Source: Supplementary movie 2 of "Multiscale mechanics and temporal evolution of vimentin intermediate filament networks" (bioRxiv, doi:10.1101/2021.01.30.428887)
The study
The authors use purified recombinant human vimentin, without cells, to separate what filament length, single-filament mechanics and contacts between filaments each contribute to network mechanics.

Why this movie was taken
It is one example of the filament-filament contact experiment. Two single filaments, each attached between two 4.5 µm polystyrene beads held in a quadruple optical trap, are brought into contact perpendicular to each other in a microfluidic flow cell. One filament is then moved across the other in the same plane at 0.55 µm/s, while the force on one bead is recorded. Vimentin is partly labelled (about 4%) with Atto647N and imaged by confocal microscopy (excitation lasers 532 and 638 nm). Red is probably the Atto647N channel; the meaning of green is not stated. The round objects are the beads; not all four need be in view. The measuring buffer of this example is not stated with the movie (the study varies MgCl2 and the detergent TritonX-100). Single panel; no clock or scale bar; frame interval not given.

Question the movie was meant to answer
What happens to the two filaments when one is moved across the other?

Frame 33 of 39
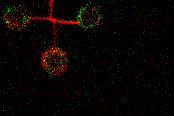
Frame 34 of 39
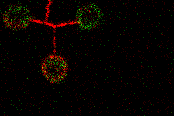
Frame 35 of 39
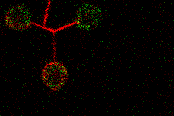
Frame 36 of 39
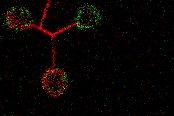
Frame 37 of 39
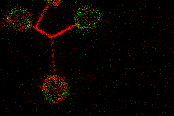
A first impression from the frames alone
Two crossed vimentin filaments appear to zip into a joined stretch that grows under load. Seen: the crossing filament's two segments do not meet the spanning filament at one point. Their meeting points separate from about 0.7 µm (frame 33) to 1.7 (34), 2.3 (36), 3 (37) and 3.8 µm (38), until the far one reaches the short arm's bead. The arm is dimmer at rest but brightens between the two points, while the part not yet reached stays dim. The first pull shows a shorter version, about 1 to 2 µm in frames 15-17. Inference: the filaments are laid side by side, so a point contact becomes a line contact with many parallel weak links. A junction that grows when loaded would stiffen a network in a way that fixed point crosslinks do not. The front still advances in frames 38-39, when the far segment is faint and then slack, so adhesion rather than far-side tension probably drives it. A sliding second contact is less likely because of the brightness step.

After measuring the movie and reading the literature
Crossed vimentin filaments zip together under load
When one vimentin filament is dragged across another, the two stick and close side by side like a zipper, which is seen in both pulls of one filament pair here and is already named, shown and counted by the authors.

Cause is untested here: one dye, no forces in the file, no buffer comparison. What follows concerns one filament pair pulled twice.

Two vimentin filaments are crossed and one is dragged over the other. They stick, and the spanning filament is pulled into a V. The moving filament's rear half then leaves from a second point further along the short arm, in 2 of 2 pulls. In the second pull the gap grows: 1.63, 2.06, 2.53, 3.47 and 4.41 µm in frames 34-38, reaching the bead in frame 39. In the first pull it shrinks from 2.53 to 1.97 µm (frames 16-17) before rupture. In movie 1, an ordinary contact, the offset is at most about 0.25 µm.

The stretch between the points is brighter than the unjoined arm in 5 of 5 measurable frames, for example 13.7±1.5 against 7.5±0.8 counts per px in frame 35. One place on the arm goes from about 8 to 17-18 as the front passes; the other arm, where no front passes, drifts by 0.91-1.21 fold. Some measurements go the other way. Frame 34 was already bright ahead of the front (15.0), the frame 17 step disappears in a column measure (8.7 and 9.0), and a brighter front half is clear in only 2 of 8 frames and reversed in two. Together with the geometry, side-by-side joining is still much the best reading. That adhesion rather than far-side tension drives it is inference from a nearly straight arm and a finally bent far segment.

Observation and interpretation hold, but this is the authors' own finding. They call it zipping, 'the parallel association of two filaments', show it in Fig. 2e,f, give two strips with force curves in Fig. S19 that match this movie by eye, and count it by buffer in Fig. S18d: only with 20 mM magnesium. The legend says so too. Figs 1, 3, S16 and S17 add context but no joined length. Nearest other work opened: a vimentin-microtubule version where zipping was sought without spontaneous bundling (PMC8213705) and axon zippering (PMC5478281).

What is left is small: joined length over time, the moving step, and one hint. Between frames 16 and 17 the V's point moved the same way as the advancing front, and the other arm lengthened from 4.77 to 6.21 µm without dimming. The join may travel, but this is 1 of 2 pulls, cannot be separated from slip, and the near segment did not gain the brightness that peeling should add. The finding should be scored as already reported.

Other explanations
1. Second point contact sliding along the arm, nothing joined between (about 4%). For: same V geometry; weak frame 17 step. Against: 5 of 5 frames brighter and a step moving with the front, larger than the control arm's drift.
2. Stretch, focus or fixed label unevenness alone (about 2%). For: frame 34 was bright ahead of the front; arms differ at rest. Against: resting short arm is even (9.1 and 8.9; 10.7 and 10.3 in its two halves), and it cannot explain separating meeting points.
3. Display or scan artefact (below 1%). Frame 18 is best read as a mid-scan rupture; frames 34-38 are mutually consistent.
4. Far-side tension, not adhesion, drives the front (about 25%, mechanism only). Against: nearly straight arm, bent far segment at the end. Forces in the far segment are not measured.

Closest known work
Nearest: source preprint 10.1101/2021.01.30.428887 (opened), same recording and same interpretation. Left as new: only joined length over time, the moving brightness step, and the frame 16-17 hint.
PMC8213705 (passages opened): four-bead assay, vimentin with microtubules; zipping sought, spontaneous bundling not seen.
PMC5478281 (passages opened): axon zippering by adhesion against tension; same mechanics, other object.
PMC3972185 (passages opened): attractive intermediate filament contacts in bulk networks; no single pair.
PMC12989643 (opened by search words): no zipping passage returned.
Dammann et al. 2016, the paper's citation for parallel association: not opened.

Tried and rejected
Free fits of frames 14, 15 and 39 diverged and were discarded. A brightness gradient along the join (earlier draft: brighter near the front) holds clearly in 2 of 8 frames (37, 38), weakly in 39, is flat in 17, 34 and 36 and reversed in 16 and 35: withdrawn. Reinforcement by the join: partly joined arm stays 4.7-5.1 µm while the other grows 4.40 to 5.30, but a small apex shift gives the same: not claimed. Stiffening of networks, and adhesion energy: untestable here.

